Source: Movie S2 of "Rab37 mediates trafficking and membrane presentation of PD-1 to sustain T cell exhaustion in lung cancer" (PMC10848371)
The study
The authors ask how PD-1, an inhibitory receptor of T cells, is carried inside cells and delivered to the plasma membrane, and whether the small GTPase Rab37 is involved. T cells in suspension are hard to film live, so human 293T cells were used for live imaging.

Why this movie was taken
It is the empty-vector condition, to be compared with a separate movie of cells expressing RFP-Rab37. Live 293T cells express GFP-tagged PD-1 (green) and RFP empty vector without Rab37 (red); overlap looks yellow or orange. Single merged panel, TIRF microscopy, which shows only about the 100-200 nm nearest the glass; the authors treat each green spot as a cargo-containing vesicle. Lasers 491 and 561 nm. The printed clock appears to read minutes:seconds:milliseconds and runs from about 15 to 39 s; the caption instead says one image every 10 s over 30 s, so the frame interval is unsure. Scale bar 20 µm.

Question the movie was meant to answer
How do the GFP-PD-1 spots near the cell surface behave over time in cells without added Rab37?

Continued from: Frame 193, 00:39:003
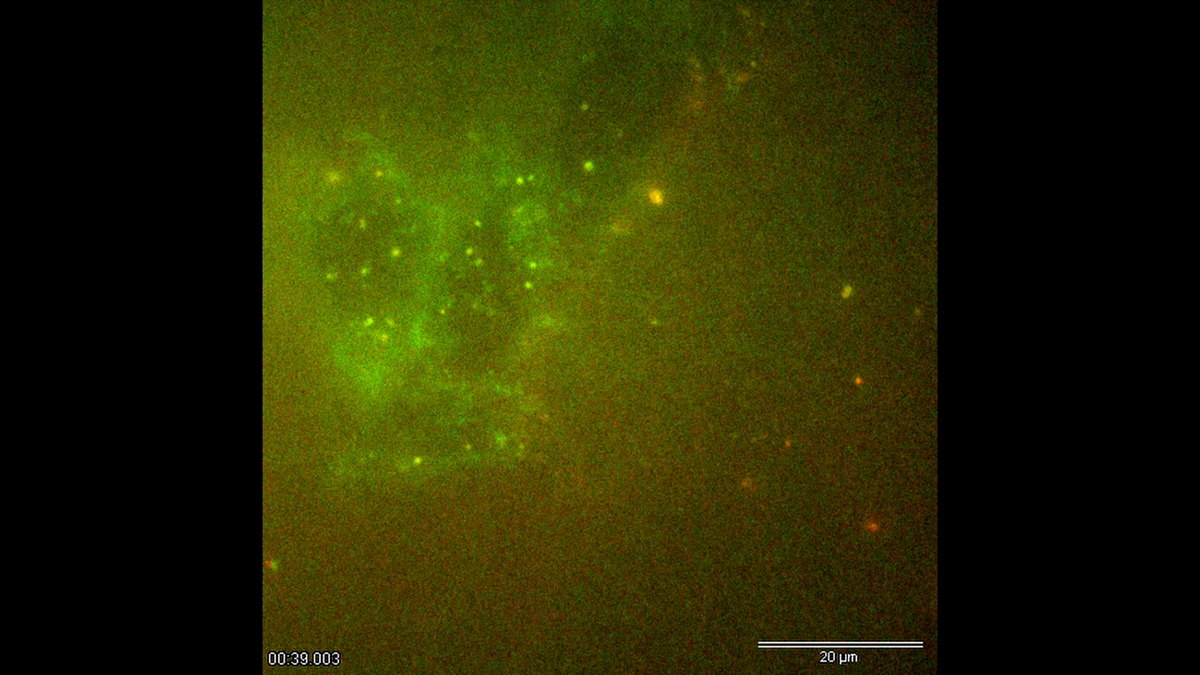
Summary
293T cells make PD-1 in the ER, process it in the Golgi and ship it in carriers that, in general, travel on microtubules, are captured beneath the membrane with the help of Rabs, and fuse through SNAREs; endocytosis returns receptor inside. Here, without added Rab37, roughly two dozen GFP-PD-1 spots lay near the adherent surface at 15 s, over haze that was probably plasma membrane plus ER. Most bright spots, including the trio and the upper-edge carrier, persisted to 39 s, usually straying about 0.3 µm. An outer pair closed at 21-24 s, parted at 26 s, closed again by 29 s and partly reopened by 32 s. The brighter carrier of a mid-footprint pair stepped about 0.4 µm at 31 s, then went back at 36 s. The upper-edge carrier dimmed to less than half between 24 and 34 s and mostly recovered by 39 s, and one member of the pair below it faded out by 29 s; neither spread into the membrane, so movement in depth is likely. Tethering or actin caging explains this confinement well, but slow endosomes or lysosomes would look similar. Outside the footprint, one GFP body wandered to and fro, probably a floating fragment or vesicle.

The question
In this cell or two touching cells, most GFP-PD-1 spots persist and jostle within small territories. Comparing 15, 22, 28, 36 and 39 s shows the same trio, upper-edge carrier and neighbours nearly in place; 21-32 s shows the outer pair's back-and-forth. I saw no sustained run and no convincing fusion flash. The movie answers the question partly. Confinement is clear, but there are only 25 separate exposures, one per clock second, and the real interval is unsure, so brief runs or fusions could be hidden. Illumination may reach deeper than ideal TIRF, and spot identity is unknown. In the RFP-Rab37 TIRF movie, GFP spots strayed roughly twice as far over a similar clock time (median about 0.5 against 0.3 µm). That agrees with more mobile carriers, but one noisier field with different timing and cell shape cannot show that Rab37 is the cause; more cells are needed.

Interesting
1. Nearly every persistent PD-1 spot also carries RFP-channel signal, in proportions that vary about threefold, although this RFP has no Rab to target it (15-39 s). Lysosomes are a good candidate, since mRFP and mCherry stay fluorescent in them (PMC3931630); autofluorescence, aggregates and signal crossing between channels are others. The confocal empty-vector movie also shows spots with both signals, some in a cell without visible diffuse RFP. I am confident of the overlap but not its cause; it means that overlap alone cannot report Rab37. LysoTracker, untransfected cells and single-label controls would test it.

2. PD-1 haze surrounds darker ovals about 15 µm across, which contain several carriers. They may be nuclear regions poor in ER, meaning that some carriers lie deeper than the membrane, or thin or weakly attached areas. The RFP channel is slightly darker there too; free RFP usually enters nuclei, which leans toward weak attachment. My confidence is low. A nuclear dye, an ER marker and a stepped TIRF angle would separate these; pHluorin-PD-1 would show true surface delivery.

3. The GFP body outside the footprint moves up to 3 µm between exposures, reverses direction and passes through focus, as a freely diffusing particle would. It could be a shed PD-1-bearing vesicle, which T cells release under strong calcium stimulation (PMC6345885), or mere debris; its identity is uncertain. Gentle washing, a membrane dye and anti-PD-1 staining of isolated vesicles would test this.

